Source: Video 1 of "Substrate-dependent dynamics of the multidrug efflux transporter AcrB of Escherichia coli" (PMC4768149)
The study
The authors use TIRF microscopy, which lights only a thin layer next to the coverslip, to follow a multidrug efflux transporter in living Escherichia coli. AcrB sits in the inner membrane and works with the linker protein AcrA and the outer membrane channel TolC. They compare cells with and without TolC, with a related transporter (AcrD), and with transported drugs.

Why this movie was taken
It shows the strain with TolC present (YKN12, tolC+), for comparison with a tolC deletion strain filmed in another movie. AcrB fused to GFP is expressed from its own chromosomal gene; no drug or inducer is mentioned. Single panel, one channel in greyscale: bright signal is AcrB-GFP fluorescence. Cells lie on a poly-L-lysine-coated coverslip. Acquired at 30 frames per second (33 ms exposure), 200 frames; no clock is printed. Scale bar 1 µm. The file was matched by its caption and file order; no label in the frames names the strain.

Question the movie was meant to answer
How do the fluorescent AcrB-GFP spots behave over time in cells that have TolC?

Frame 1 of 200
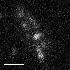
AcrB is a trimeric pump in the inner membrane of *E. coli*. It uses the proton gradient to cycle its three subunits through drug loading, binding and release. AcrA joins it across the periplasm to TolC, the outer membrane channel, so drugs leave the cell directly. A free AcrB trimer should diffuse within the fluid inner membrane, whereas a pump docked to TolC is tethered to a much less mobile outer membrane through the cell wall. The motion of AcrB-GFP can therefore report on assembly, and this tolC+ strain shows it with the channel available.

At the start, AcrB-GFP is unevenly distributed over the membrane facing the coverslip. It forms two bright patches and several fainter ones, most strung along a track of roughly 2.5 µm, a plausible length for one cell, though no outline is visible. One dim patch lies apart and could belong to a neighbour. The brighter patches probably hold more GFP, perhaps several trimers, or lie closer to the glass; the stripes within them are too noisy to read as structure. Chromosomal expression keeps pump numbers near natural levels, which suits this sparse pattern. One frame cannot separate tethered from diffusing pumps; what matters next is whether each patch stays put, wanders or disappears.

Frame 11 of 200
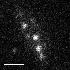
Most of the AcrB clusters hold their positions over this third of a second, as expected if many pumps are tethered. The central patch stays within about 0.1 µm, less than its own width, and the spot nearer the far end of the track also stays put. Reported diffusion of bacterial inner membrane proteins is roughly 0.01-0.1 µm²/s [PMC3485324], so a free AcrB trimer would wander about 0.12-0.36 µm in that time; the slow end of that range is barely distinguishable from what is seen here. Docking through AcrA to TolC is a likely anchor, but so short a span cannot exclude slow diffusion or another kind of confinement.

The elongated patch at the other end resolves into two neighbouring sites that alternate in brightness without a clear exchange of position. The central patch also dims and recovers within a few frames, so my earlier link between brightness and GFP number was too strong: GFP blinking and photon noise could cause this flicker. The fainter haze between spots may include mobile AcrB, but no track can be followed in it.

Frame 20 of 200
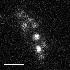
The main AcrB clusters remain anchored through another third of a second. The central one shifts by less than 0.1 µm, and both sites near the cell end keep their places. Over the roughly 0.6 s since the start, free diffusion at the rates I used earlier would carry a trimer about 0.16-0.5 µm, so confinement, plausibly by TolC docking, gains some support, though this strain alone cannot identify the anchor.

The dim patch lying apart from the cell disappears within the first exposure of this interval and does not return. A steady faint spot lost in one step is what a single GFP bleaching would produce, although a loose particle leaving the glass would look the same.

Fainter AcrB signals within the cell are also short-lived. A weak spot beside the central cluster persists for several frames, then fades without a visible path into its neighbour. It may have blinked, bleached or begun moving too fast to track. Another weak signal recurs across the cell from the spot nearer the far end, about 0.5 µm away, so the pumps occupy a strip of membrane rather than the single track I described. The inner site near the cell end finishes brighter than before, but for one exposure only, which does not show pumps being recruited.

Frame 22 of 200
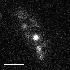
The AcrB pumps are still held at their sites over these 67 ms, but the interval is too short to test the anchoring further. The central cluster moves by only about 0.05 µm. A freely diffusing trimer would be expected to cover about 0.05-0.16 µm in that time at the rates I used before, so this shift is compatible with tethering or with slow diffusion, and noise in its outline could produce much of it.

Near the cell end, the brighter AcrB site loses much of its signal within one 33 ms exposure and remains dim but in place. No comparable spot appears beside it, which argues against the whole cluster moving away. GFP blinking, bleaching or photon noise is more likely than pump disassembly, especially as the central cluster dims and recovers at the same time. The paired weak signals toward the far end persist for one frame, then one becomes diffuse, again without a path that would show a pump moving.

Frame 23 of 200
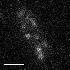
The central AcrB site loses most of its fluorescence within one 33 ms exposure, leaving only a faint remnant in place. The sites near the cell end keep their positions and roughly their brightness, so this is local rather than a drop in illumination or focus. GFP blinking or bleaching is the likeliest cause. A pump released from TolC and diffusing at the earlier rates would cover only about 0.04-0.12 µm, too little to erase the spot. Such an abrupt loss suggests few active GFPs, perhaps one trimer, so my label "cluster" may be wrong, although near-simultaneous loss of several GFPs would be unusual.

Meanwhile, a weaker AcrB spot brightens about 0.4 µm across the cell. Reaching it in one frame would need roughly 1 µm²/s, ten or more times the expected mobility, and faint signal was already there, so a separate pump turning bright is more plausible than a jump. Whether the central site recovers will help separate blinking from bleaching.

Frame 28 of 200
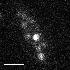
The AcrB at the central site was not permanently lost: its GFP signal partly returns within one 33 ms exposure, dips slightly, then climbs to a strong peak by 167 ms. It reappears within roughly 0.05 µm of the faint remnant, whereas free diffusion at the earlier rates would carry a trimer about 0.08-0.26 µm. Reversible GFP blinking in an anchored assembly explains this best, so complete bleaching or lasting departure is now unlikely. A mobile pump captured at the same site remains possible, but none is seen arriving. The strong, uneven recovery weakens my suggestion of a single trimer; several GFPs may contribute, or the membrane may have moved nearer the glass.

The spot across the cell fades as the central one returns, yet weak signal later recurs there while the centre is bright, supporting two separate sites over one pump hopping between them. The two sites near the cell end also trade brightness without moving, consistent with stationary pumps that flicker.

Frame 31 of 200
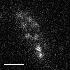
The AcrB pumps keep their places while their GFP output fluctuates, which favours anchored assemblies over exchange of pumps between sites. The central site dims sharply after its peak, partly rebounds one exposure later, then drops to a faint remnant within about 0.05 µm of where it began. Its last peak was therefore brief. Because neighbouring sites do not follow these swings, the membrane moving toward the glass is a less likely cause than GFP blinking and photon noise.

As the centre fades, the inner of the two sites near the cell end brightens, about 0.6 µm away. Covering that in 33 ms would require nearly 3 µm²/s, far above the expected mobility, and weak signal was already there, so this is probably a resident pump brightening rather than one arriving. The spot across the cell persists whether the centre is bright or dim, so the alternation I noted earlier was probably coincidental.

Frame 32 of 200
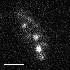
The central AcrB pumps regain their GFP signal within one 33 ms exposure, about 0.05 µm or less from the faint remnant. This second recovery at the same site strengthens the case for blinking in an anchored assembly, probably docked to TolC, over pumps leaving and returning. The spot across the cell fades at the same time, but weak signal remains there, so this renewed alternation still does not show a pump hopping between the two sites.

The inner site near the cell end brightens in place, as does the spot nearer the far end. The outer site beside it keeps about the same signal, so a general rise in illumination is unlikely. The outer site's centre sits slightly further out, by less than 0.1 µm, which the noise of a weak spot beside a much brighter neighbour could produce; it is not evidence of a moving pump.

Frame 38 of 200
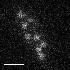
The AcrB pumps remain held at their sites over these 200 ms, even as the two strongest GFP signals fade. The central site peaks after 67 ms, then falls in the next exposure; the inner site near the cell end stays bright through that drop and falls one exposure later. Staggered losses, each leaving a remnant within about 0.05 µm of its site, fit separate blinking or bleaching better than a focus change or pumps leaving. Whether this signal returns will help separate the two.

The spot across the cell and the central one are clearly lit together at 33 ms, which strengthens the view that they are different pumps. The outer site near the cell end also keeps its place.

AcrB signal also sharpens on the opposite flank, about 0.4 µm from the inner site. Weak signal recurred there beforehand, so a resident pump probably brightened, though a slowly moving one nearby remains possible.

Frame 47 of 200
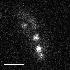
The AcrB pumps at the central site and the inner site near the cell end are still there: both regain strong GFP signal, so bleaching or lasting departure cannot explain their earlier fading. The central site brightens, drops to a remnant by 100 ms, then is bright again from 133 ms; the inner site dims with it but peaks only at the end. Both return within about 0.05 µm, whereas free diffusion at the earlier rates would cover about 0.11-0.35 µm in these 300 ms. Blinking in anchored assemblies, probably docked to TolC, remains the simplest reading.

The AcrB signal on the opposite flank fades in place within the first exposure, with no path toward the inner site, so that site's brightening need not mean a pump joined it. The spot across the cell also fades. Toward the far end, one spot persists while its outer neighbour gives way to haze, which could reflect blinking, bleaching or pumps moving too fast to resolve.

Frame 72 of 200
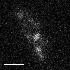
The AcrB pumps remain anchored over this longer stretch, the strongest evidence for confinement so far. The central site and both sites near the cell end stay within about 0.1 µm over 833 ms, whereas free diffusion at the earlier rates would carry a trimer about 0.2-0.6 µm. Measured from the start, about 2.4 s, the expected wander is 0.3-1 µm, so even slow free diffusion is now hard to sustain. TolC docking remains the likely anchor, untested by this strain alone.

The outer site near the cell end is bright for roughly the first half of the interval, then weakens. The inner site ends dimmer too, so some GFP may be bleaching, though earlier recoveries mean blinking is not excluded. The central site flickers and ends broader, perhaps because neighbouring pumps contribute, or from noise.

Toward the far end, the spot I called persistent is intermittent: it vanishes, returns within about 0.05 µm, then vanishes again, with blinking likelier than repeated departure and return.

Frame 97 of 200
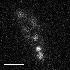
The central AcrB site loses close to half of its GFP signal for good in this interval. It stays strong for about 430 ms, then drops in one exposure at about 470 ms; afterwards it still flickers, but around a mean of roughly 55% of its earlier level. Earlier dips recovered within a few exposures, so this step is better explained by bleaching of one or more GFPs, or departure of one pump, than by another blink. What remains keeps its place within about 0.05 µm, so at least one labelled pump is still held there. More than one active GFP must therefore have shared this site.

The sites near the cell end do not take part in the step. Their dimming last time was largely reversible: both finish brighter, in place. The inner site's GFP almost disappears at about 570 ms, then returns as a compact, intense spot within roughly 0.05 µm. Over the 3.2 s since the start, free diffusion at the earlier rates would give about 0.4-1.1 µm, so tethering still fits best, although new pumps captured at the same sites cannot be excluded.

Toward the far end, weak AcrB signal on the flank brightens by about 130 ms, then spreads into haze. Its average position stays within about 0.1 µm, so no mobile pump can be identified there.

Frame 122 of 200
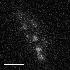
The AcrB pumps still hold their sites after another 833 ms, while their GFP output swings independently. The inner site near the cell end stays within about 0.05 µm as it flares at about 430 ms, weakens, then flares again at 700 ms before falling. The central site peaks between these flares, at about 570 ms, and is faint during the second. Both remain detectable at these opposite extremes, so this looks like separate pumps flickering rather than one group moving about 0.6 µm between sites. Over the 4 s since the start, free diffusion at the earlier rates would give about 0.4-1.3 µm. Stable docking to TolC remains the likely explanation.

The central site does not regain its former strength: over the whole interval it averages about half its level before the step. That persistence favours bleaching or loss of a pump over a long dark state. Its average centre now lies about 0.05 µm toward the spot across the cell. Two emitters slightly apart, one of them now dark, would shift the centre this way without any pump moving.

Toward the far end, AcrB signal recurs at its familiar flank position. The spot across the cell also faintly reappears near its earlier place.

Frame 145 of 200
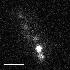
The AcrB assembly at the inner site near the cell end enters a longer bright spell without leaving its place. Its GFP signal is diffuse early on, compact by about 270 ms and intense by 370 ms. It sags for three exposures around 570 ms, then recovers and reaches its highest level at the end of this 767 ms interval, while its centre remains within about 0.05 µm. Earlier flares were briefer, so independent blinking alone is a less comfortable explanation. Several GFPs may have become bright together, mobile pumps may have been captured there, or that membrane patch may have moved closer to the glass; I was too quick to treat brightening there as only resident pumps flickering.

The central AcrB signal, still at its reduced level, nearly vanishes as the inner site flares, but weakly recurs in place while the flare continues, so wholesale transfer is unlikely. The spot across the cell lights clearly at about 300 and 730 ms, with the centre also lit. No pump is seen travelling between them. Toward the far end, a flank spot sharpens repeatedly at the same place, consistent with blinking. Anchoring, probably through TolC, still best explains the fixed positions.

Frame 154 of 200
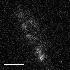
The bright spell at the inner site near the cell end subsides, while AcrB itself still appears anchored. The GFP signal slides down over about 130 ms to roughly two thirds of its peak, stays near that level with flicker for about 130 ms, then falls to a diffuse remnant in the last exposure, still within about 0.1 µm of its earlier centre. Several fluorophores going dark separately could cause this, but the steps are no larger than the ordinary frame-to-frame flicker, so they cannot be counted, and a final dip of one exposure may not last. Departure of a few mobile pumps is possible, but none is seen leaving. The outer site, about 0.4 µm away, stays comparatively bright at the end, which makes a broad retreat of the membrane from the glass less likely as the cause.

The central AcrB site is almost dark at 133 ms, compact and bright at 200 ms, then faint again at 300 ms. The inner site remains lit during that flash, so no wholesale transfer is needed to explain it. The spot across the cell is lit in the first exposure and again, more weakly, at the end, near its old place, probably from a separate pump. Reuse of the same sites after 5.1 s continues to favour stable docking, probably to TolC.

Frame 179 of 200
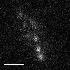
The AcrB pumps at the inner site near the cell end were not lost when their long bright spell ended. Their GFP signal is strong again within one or two exposures, is brightest at about 330-400 ms, weakens by about 570 ms, then rises at 700 ms, always within roughly 0.1 µm. Reversible dark states therefore explain the earlier fall better than bleaching or lasting departure. The outer site also varies while keeping its place, and over the 5.9 s since the start free diffusion would give about 0.5-1.5 µm, so anchoring, probably to TolC, still fits best.

The central AcrB site stays at its reduced level and keeps its centre within about 0.05 µm when neighbouring exposures are averaged. It is lit in the first two exposures, fades while the spot across the cell is lit at about 130 ms, and is lit again one exposure later, becoming compact and bright at about 430 ms. Because it was bright beforehand and returned to the same place, capture of a pump from the spot across the cell, 0.35 µm away, need not be invoked. Weak signal at both sites at the end again favours separate blinking pumps.

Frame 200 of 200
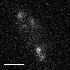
The central AcrB site goes dark in a second lasting step. It stays lit at its reduced level for about 270 ms, then drops in the next exposure to near the cell background and remains there for the final 0.43 s. Its earlier dips to this level lasted no more than about 0.1 s, so loss of the last active GFP there, most simply by bleaching, is likelier than another blink, though departure of the pump or an unusually long dark state cannot be excluded before recording stops. Together with the earlier loss of about half the signal, this fits a site holding only a few active GFPs. A brief speck across the cell does not show that pumps moved there.

The AcrB pumps near the cell end finish the movie where they started, which fits stable anchoring. The inner site's GFP flares at about 130 ms, fades to a faint remnant by 600 ms, then recovers by 700 ms within roughly 0.1 µm. The outer site stays bright while the inner one is weak, then dims. Over the full 6.6 s, free diffusion at the earlier rates would give about 0.5-1.6 µm. Docking through AcrA to TolC is the likely anchor; repeated capture at the same sites remains possible, and a comparison with cells lacking TolC is needed to test it. Toward the far end, AcrB spots keep recurring near familiar places.

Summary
AcrB, the inner-membrane pump, joins TolC in the outer membrane through AcrA, and the assembled complex should move far less than a free trimer. In this apparent single cell, AcrB-GFP forms about half a dozen or more sparse spots whose sites persist for 6.6 s while their brightness flickers. The flicker differs between sites and shows little memory from one exposure to the next. The central site almost goes dark at 0.73 s and recovers by 0.9 s. By 1.2 s spots are lit at several sites along both flanks. The central site then loses signal in two lasting steps: close to half at 2.8 s, and nearly all the rest at 6.2 s. Bleaching of a few GFPs is the simplest cause. The two sites near one cell end remain within about 0.1 µm throughout; the inner one has a brighter spell, interrupted once, from about 4.4 to 4.9 s, then returns to its usual flicker. These observations fit anchored pumps with blinking and bleaching GFP, with docking to TolC the probable anchor. Capture of new pumps at the same sites could look similar.

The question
In the tolC+ strain, the AcrB-GFP spots stay put while flickering independently and slowly bleaching. Frames 1, 38, 122 and 200 show the sites near the cell end keeping their places, whereas free diffusion at reported inner-membrane rates of 0.01-0.1 µm²/s [PMC3485324] would carry a trimer 0.5-1.6 µm. Frames 23, 28 and 32 show the central signal fading and returning in place. The companion films link this to TolC. In the tolC deletion cell the spots wander and the spot pattern is largely lost within about 1 s, as for diffusion near 0.02 µm²/s; here it is still largely intact after 3 s, as for 0.001 µm²/s or less. Supplying TolC from a plasmid restores fixed spots. AcrA touches the peptidoglycan [PMC6570770], but any such contact does not hold pumps still in the deletion cell. The comparison rests on one apparent cell per film, matched by caption, and a mobile fraction could hide in the haze.

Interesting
1. The central site's two lasting losses (frames 85-86 and 187-188) come from points about 0.1 µm apart, once the signal lost in each is located. GFPs within one trimer would lie far closer, so this site probably held two neighbouring pumps too close to resolve. Confidence is moderate, because slow movement of the remaining pump could also separate the two points. Counting bleaching steps in many spots, with fixed cells as control, would test it. A spot beside the cell also disappears in one step (frames 11-12), as expected for a single GFP.

2. Each spot's flicker involves its whole area, exceeds pixel noise, and is nearly independent of its neighbours. GFP blinking is likely, but small movements toward and away from the glass are possible. The central and across-cell sites, about 0.35 µm apart, alternate only weakly and are both lit in frame 38, so exchange of a pump between them is not needed. Faster imaging, or a label that does not blink, would test it.

3. AcrB sites recur in two rough rows along the flanks (frame 38), and the two longest-lived bright sites lie near one cell end. Others have reported that TolC makes AcrB accumulate at the old pole (cited in PMC5852019), so docking positions may be inherited with the outer membrane. Chance placement of few pumps could produce this pattern, so confidence is low. Mapping sites in many cells of known pole age, with TolC labelled, would test it.

